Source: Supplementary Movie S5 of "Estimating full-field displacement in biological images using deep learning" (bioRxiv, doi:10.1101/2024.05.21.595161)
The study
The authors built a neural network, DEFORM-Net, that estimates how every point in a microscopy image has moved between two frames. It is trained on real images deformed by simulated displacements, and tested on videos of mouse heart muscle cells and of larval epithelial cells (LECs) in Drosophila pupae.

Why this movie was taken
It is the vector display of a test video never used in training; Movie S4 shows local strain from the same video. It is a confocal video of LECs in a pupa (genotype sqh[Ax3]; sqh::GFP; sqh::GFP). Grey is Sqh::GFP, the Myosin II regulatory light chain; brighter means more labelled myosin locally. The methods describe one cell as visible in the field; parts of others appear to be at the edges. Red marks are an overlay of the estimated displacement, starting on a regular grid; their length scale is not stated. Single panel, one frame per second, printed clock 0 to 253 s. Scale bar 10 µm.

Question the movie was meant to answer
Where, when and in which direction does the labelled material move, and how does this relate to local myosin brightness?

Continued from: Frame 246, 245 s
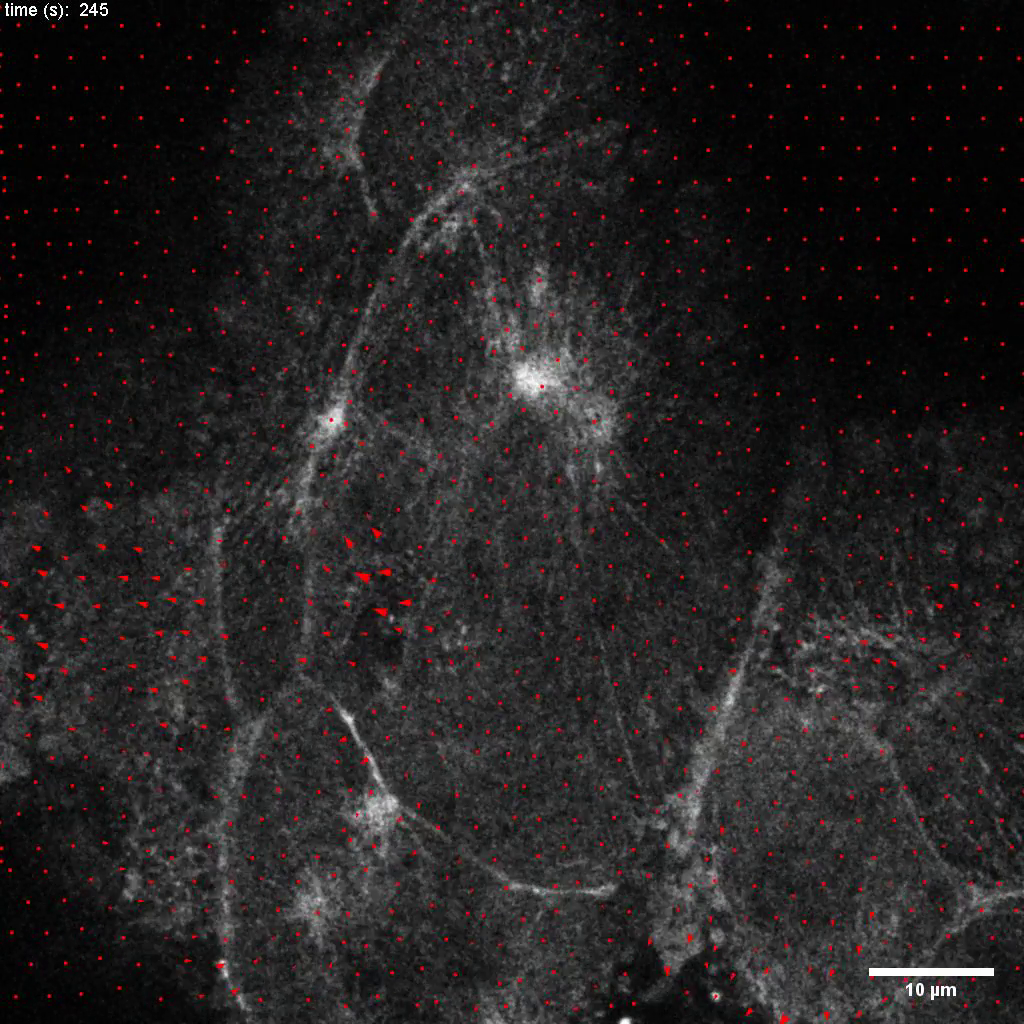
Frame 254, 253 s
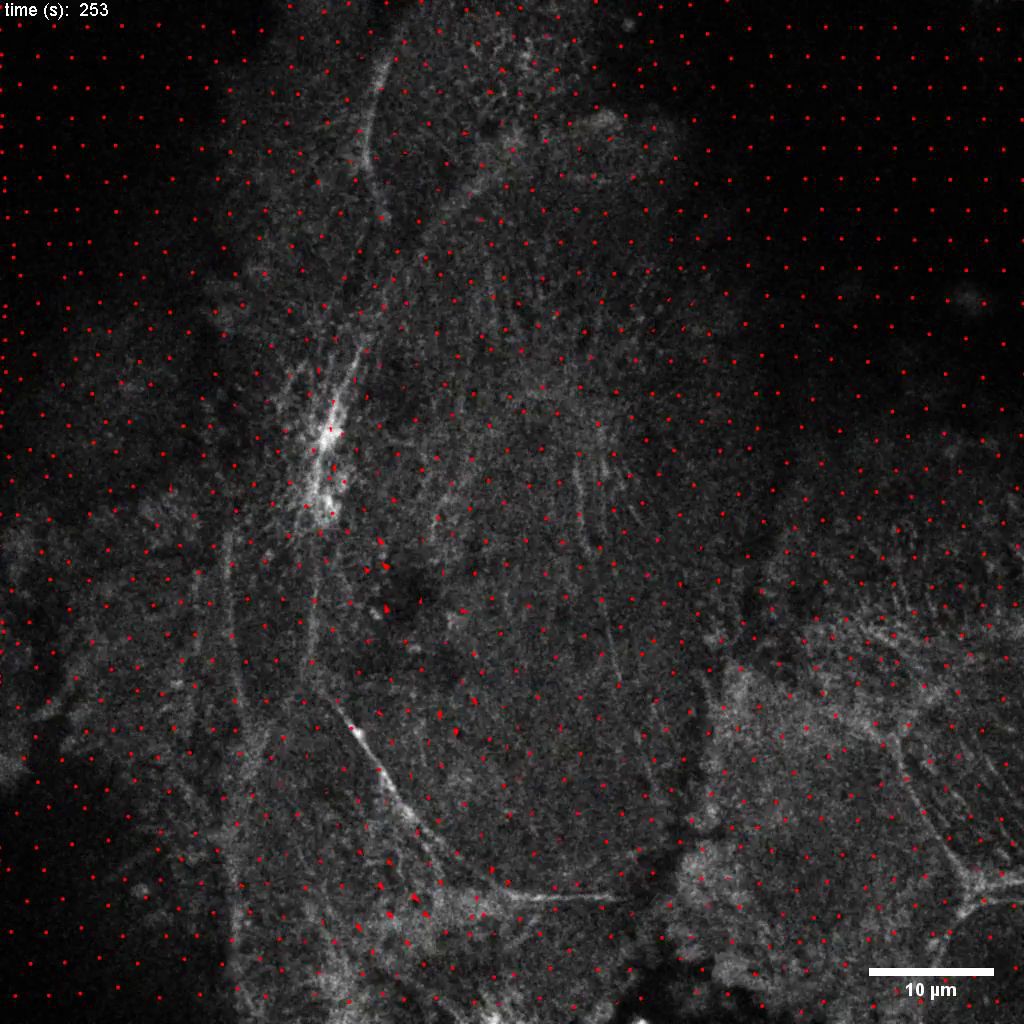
The central cell has ended its sixth pulse. From 245 to 250 s the last medial focus faded in place, leaving fine filaments with almost no displacement, which supports local myosin disassembly. No new medial pulse has begun; instead, the spot on the curved cable extends several micrometres toward the far end as filaments gather on both sides. Myosin is probably being recruited there, perhaps by junctional Rho, although this cell and its neighbour may both contribute.

The far-end neighbour's foci also disperse into loose meshwork, and the kink they made in the shared border relaxes slightly, consistent with lost pull. Large displacements that reverse direction between 246 and 248 s belong to a sideways jerk of the whole tissue from 242 to 247 s, not to contraction. Similar jerks came near 32, 88, 141 and 196 s, roughly every 50 to 55 s, so the pupa itself probably moves. The image blurs afterwards, so a focus shift may add to the fading of the border with the adjoining cell.

Across the film, motion followed active condensation and often appeared in dim surroundings; bright myosin could move or stay still, so brightness alone did not predict flow.

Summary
The central larval epithelial cell runs repeated contractile pulses in its medial actomyosin network while keeping a separate junctional cable. Six pulses began near 7, 54, 85, 138, 181 and 204 s, some overlapping, and their dense area peaked near 25, 66, 108, 157, 194 and 232 s. These 37 to 49 s intervals are much shorter than the 180 s median for actin foci in other LECs (PMC7132776). Each pulse usually started as separate Sqh::GFP foci, with meshwork then filling the gaps, so myosin was probably recruited locally, perhaps by Rho and Rho-kinase, as well as gathered by flow. The network then condensed, often one-sidedly, as at 71 s and from 231 to 240 s. In the first four pulses the bright cable-side part also shifted about 7 to 9 µm toward the cable, faster than the network itself appeared to flow, suggesting assembly ahead and loss behind. Pulses largely ended by fading nearly in place (36–43, 116–132, 245–250 s), which suggests disassembly, with stretch as the network relaxed.

The border with the adjoining cell moved in during the first pulse and back out by about 2 µm afterwards. Over the film, however, the far-end border and the cable each ended roughly 4 to 5 µm farther in, so a modest net narrowing is possible, although outer borders are partly out of view. By 253 s only fine medial filaments remained, while myosin gathered at the cable. The film shows myosin location, not Rho activity or force.

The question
The movie answers this partly. Displacement pointed mainly toward the assembling network and was greatest while myosin was still increasing: local compression in the authors' strain display peaked about 6 to 11 s before dense area did, in each pulse. During early growth, strong motion fell on bright and dim material roughly in proportion to their areas, mostly in dim cytoplasm, while the bright core barely moved (20, 62, 188 s). A nearly still core is expected where flow converges, so it does not exclude concentration by flow. Later, motion often shifted onto the bright trailing edge (71, 229–240 s), and bright foci sometimes travelled (109–116, 158–166 s). Fading usually brought little motion. Rising myosin and active condensation therefore predicted flow better than brightness. The limits are the unstated vector scale, sparse texture in dim regions, and sideways jerks of the whole tissue near 32, 86–90, 138–144, 194–198 and 242–247 s, which create large vectors unrelated to the pulses. No myosin perturbation tests cause.

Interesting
1. The cable's middle moved inward by roughly 5 µm, mainly in steps at 60–85, 150–190 and after 230 s, with little net movement between; a faint line in the neighbour moved about 1 µm. Medial pulses that end beside the cable may ratchet this border. Confidence is moderate, because the third pulse also reached the cable without moving it. Longer imaging with a membrane marker, plus laser cuts of medial network or cable, would test it.

2. Neighbours differ in timing. The far-end neighbour peaked near 35, 77, 135 and 185 s, usually while the central network was low or changing, whereas the first-end neighbour peaked with it near 67 and 104 s and out of phase near 38 and 140 s. Stretch from one cell's contraction might trigger or delay the next. Confidence is low, with few cycles. Cross-correlation over many cells, then optogenetic Rho activation in one cell, would test it.

3. Myosin returned to nearly the same site, at the first end away from the cable, in all six pulses (peaks near 13, 53, 93 and 116, 148, 200 and 235 s). Retained actin or Rho regulators may prime it. Confidence is high for recurrence and low for mechanism. Imaging Rho and actin reporters with Sqh, and mapping foci in a cell-based frame, would test it.

